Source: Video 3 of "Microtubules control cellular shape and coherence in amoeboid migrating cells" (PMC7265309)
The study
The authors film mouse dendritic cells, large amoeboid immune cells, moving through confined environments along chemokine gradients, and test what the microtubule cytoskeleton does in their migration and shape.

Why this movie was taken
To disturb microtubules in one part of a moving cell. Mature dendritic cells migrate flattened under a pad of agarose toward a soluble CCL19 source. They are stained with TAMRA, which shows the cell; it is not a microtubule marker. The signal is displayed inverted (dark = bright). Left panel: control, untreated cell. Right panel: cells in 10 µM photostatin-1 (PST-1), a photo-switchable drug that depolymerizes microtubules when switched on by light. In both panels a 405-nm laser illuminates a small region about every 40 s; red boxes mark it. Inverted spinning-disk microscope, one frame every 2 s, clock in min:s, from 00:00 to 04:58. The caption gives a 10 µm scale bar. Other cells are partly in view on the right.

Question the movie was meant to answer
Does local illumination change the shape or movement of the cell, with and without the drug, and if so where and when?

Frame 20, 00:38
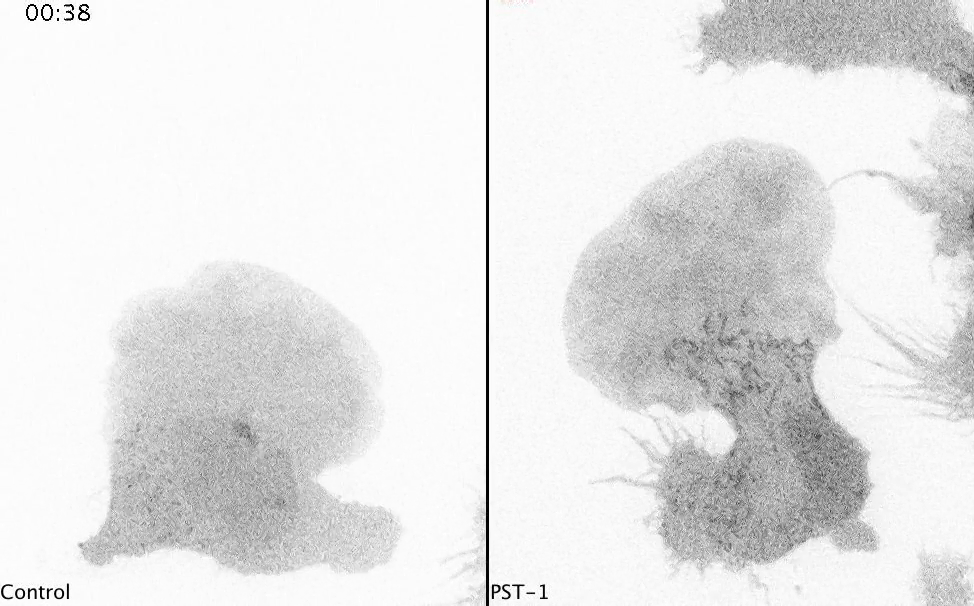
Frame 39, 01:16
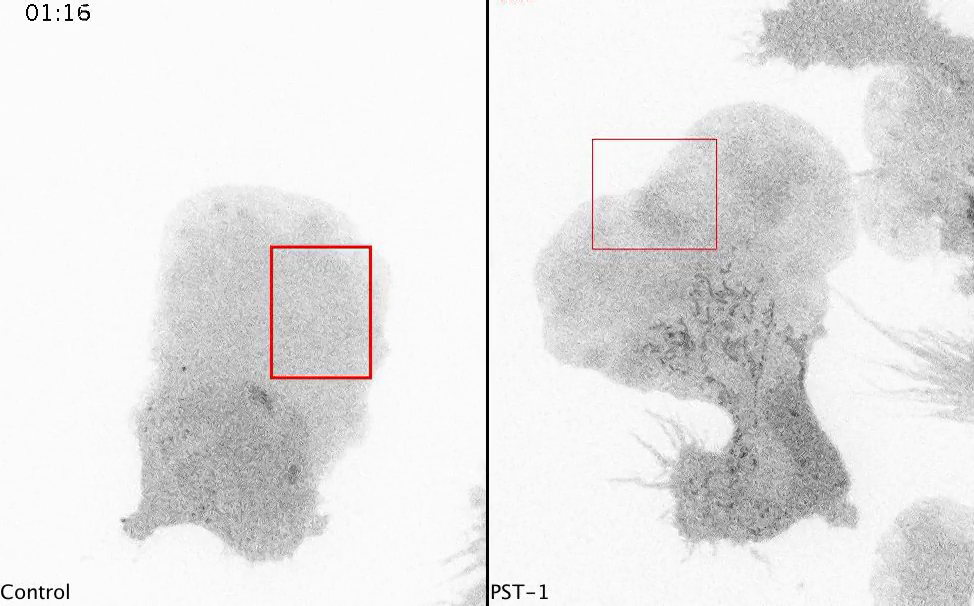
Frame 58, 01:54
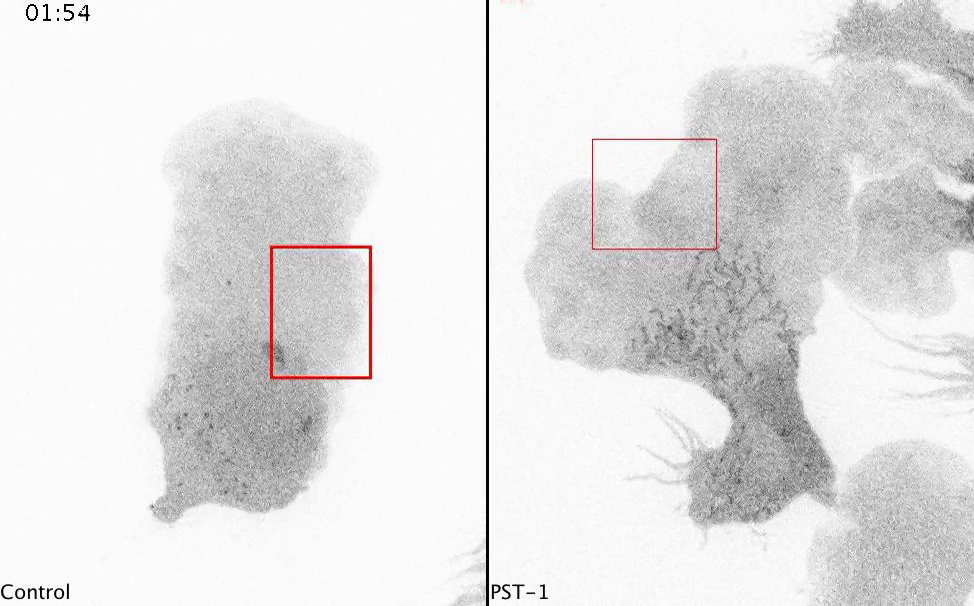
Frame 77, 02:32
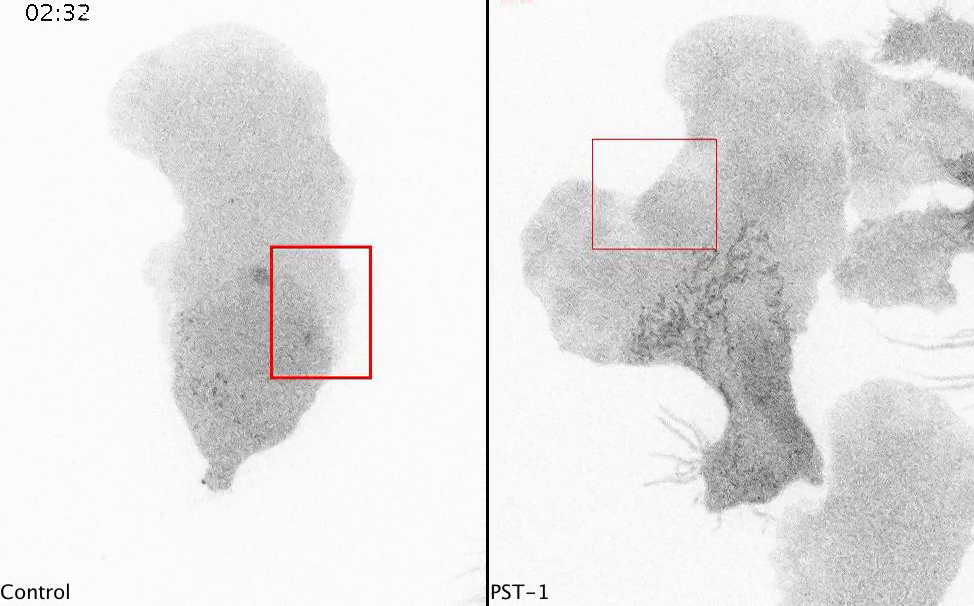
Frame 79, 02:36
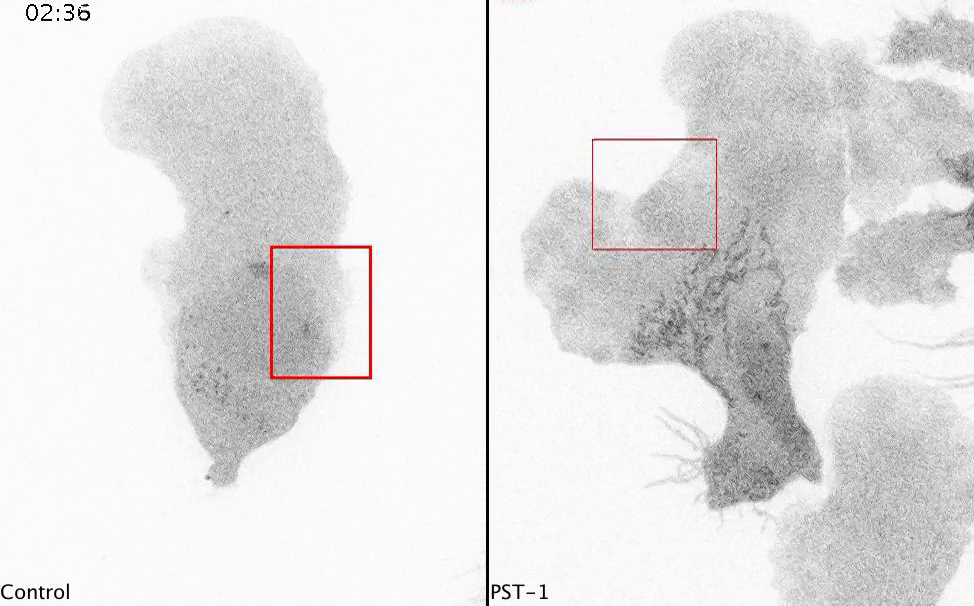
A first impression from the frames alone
The organelle-like threads go from a transverse row, to a forward fan, to a tight perinuclear cap. Frames: at 00:00-00:24 many threads sit in a sideways row at the neck-lamella border. From about 00:34-00:50 they point forward and spread as a fan behind the lit region, with the longest reach around 01:30-02:30. From about 02:40-03:00 the fan closes into a dense arc around a pale oval. Established: mitochondria and ER are held outward largely by microtubules and tend to collapse toward the nucleus when microtubules are lost. Inference: the fan may indirectly show that central microtubules survived the early pulses. The late collapse could then mean that microtubule loss spread beyond the lit spot. This would challenge my earlier reading that the restraint stayed local. The fan began to form at or just before the first box. The oval also moves forward into the threads, so simple crowding is a real alternative.

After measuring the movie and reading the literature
Advancing cell body crowds threads; no collapse
In one drug-treated immune cell, dark thread-like structures seem to fan forward and then close round the cell body, but tracking shows that nearly all keep moving forward while the denser body behind gains on them, so the cap needs no loss of microtubules to explain it.

This is one cell, and the tests that would decide cause (microtubule and organelle labels, an unlit PST-1 cell) cannot be run on these movies.

The threads do change arrangement much as the first reader described. They begin as a sideways row at the neck, project forward as a fan, and end as a dense arc around a pale dome in front of a dark oval. The word collapse does not survive measurement.

I first undid three jumps of the PST-1 field, at frames 80, 128 and 131. The first falls where the reader places the start of closing. In stitched coordinates the thread front advances overall, with a pause at frames 81-100. Sideways spread falls only from 142 to 134 pixels. Local tracking gives forward medians in six of six epochs, with 1-3% of samples clearly rearward after frame 42.

What changes is the body behind. Between frames 81 and 127 its front advances at about 1.4-1.6 pixels per frame in most usable strips, against 0.8 for threads just ahead. Spots inside the body, followed with the same tracker, average 1.04-1.24, with a wide error from one early contrary value. The gap to the nearest thread shrinks in six of seven strips and grows in one at the cell edge; the gap to the farthest shrinks in seven of seven. The simplest account is that the body, probably carrying the nucleus, gains on the threads and packs them. Neither nucleus nor organelle is labelled, so this is inference. The pause is not explained by crowding alone.

Timing also weakens spreading microtubule loss. The pulse leaves a frame-difference signature at seven of seven expected times in the control panel but three of seven in the PST-1 panel, the last at frame 61. The cap forms after illumination of this cell seems to have stopped. Delayed drug action remains possible. The early fan does not clearly follow the first pulse: tips project by frame 19, and thread area and contrast were already rising. Nor does the fan prove that central microtubules survived; alignment of mitochondria with microtubules is known in other cells, but nothing here marks microtubules.

Nothing here replicates it. The control cell shows puncta, and Videos 2, 7 and 8 carry other labels. The source passages and Figures 2, S1 and S2 that I opened do not analyse threads. Organelles ahead of the nucleus in dendritic cells under agarose are reported, as is perinuclear clustering of mitochondria under confinement. Crowding is favoured; microtubule loss is untested.

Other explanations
1. Delayed or spreading microtubule loss collapses the threads (about 8%). For: the cap follows three pulses; active drug could diffuse (inference; PMC11304547 says this of irreversible photoactivation); the thread front paused at frames 81-100. Against: forward medians in 15 of 15 start frames, spread kept, pulses absent after frame 61. It could coexist with crowding.
2. Actin-driven clustering of mitochondria on the nucleus under confinement (about 5%). For: reported within 15 min under agarose, not blocked by nocodazole (review PMC12396426). Against: there clusters press into the nucleus; here a front arc forms as the body arrives. Organelle identity unproved.
3. Focus or contrast change alone (about 5% for the cap; a substantial share of the early row-to-fan change). For: thread area and contrast rise before the first pulse. Against: thread lines and body can be followed in kymographs through the cap period.
4. Pulse 1 triggered the fan (separate claim, about 5%). Front slope -1.19 px/frame before, -1.61 after; but tips appear by frame 19 and median thread velocity is -0.50 in both epochs.

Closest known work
Nearest: PMC12307229 (passages opened). DCs under agarose switch between nucleus-first and MTOC-first; Golgi and lysosomes can sit ahead of the nucleus. Same: DCs under agarose, organelles ahead of the nucleus. Differs: no mitochondria in the passages returned, no PST-1. Left as new: only one cell in which the dense body is seen gaining on thread-like organelles over about 90 s.
PMC7265309 (source, passages opened): MTOC mainly behind the nucleus; local PST-1 retraction; no thread analysis.
PMC12396426 (passages opened; review of Ghose et al.): mitochondria cluster round the nucleus within 15 min of agarose confinement, by actin and ER; nocodazole slightly enhances it. Differs: imposed compression, clusters indenting the nucleus.
PMC10008531 (passages opened): mitochondria co-align with microtubules in Xenopus melanocytes, lost with nocodazole. Supports the premise only.
PMC11304547 (passages opened): PST photoswitching and relaxation. PMC12533555 (searched inside): kinesin-1 in DCs, no mitochondrial passage returned.

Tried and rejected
Automatic leading-edge slopes: rejected, the cell leaves the crop and a neighbour enters the strip. First dense-front fits (-1.14, -1.29, -1.38; x332 and x340 unstable): replaced by level crossing, where x340 still failed. Whole-thread orientation as proof of row-fan-cap: too weak. Control panel as unlit match: it is lit, drug-free and without threads. Videos 2, 7, 8 as organelle controls: wrong labels; Videos 2 and 7 show microtubules beside and around the body or nucleus in cells not treated with PST-1, but cannot test threads. Searches for mitochondria in migrating leukocytes and nucleus pushing organelles gave no direct match.

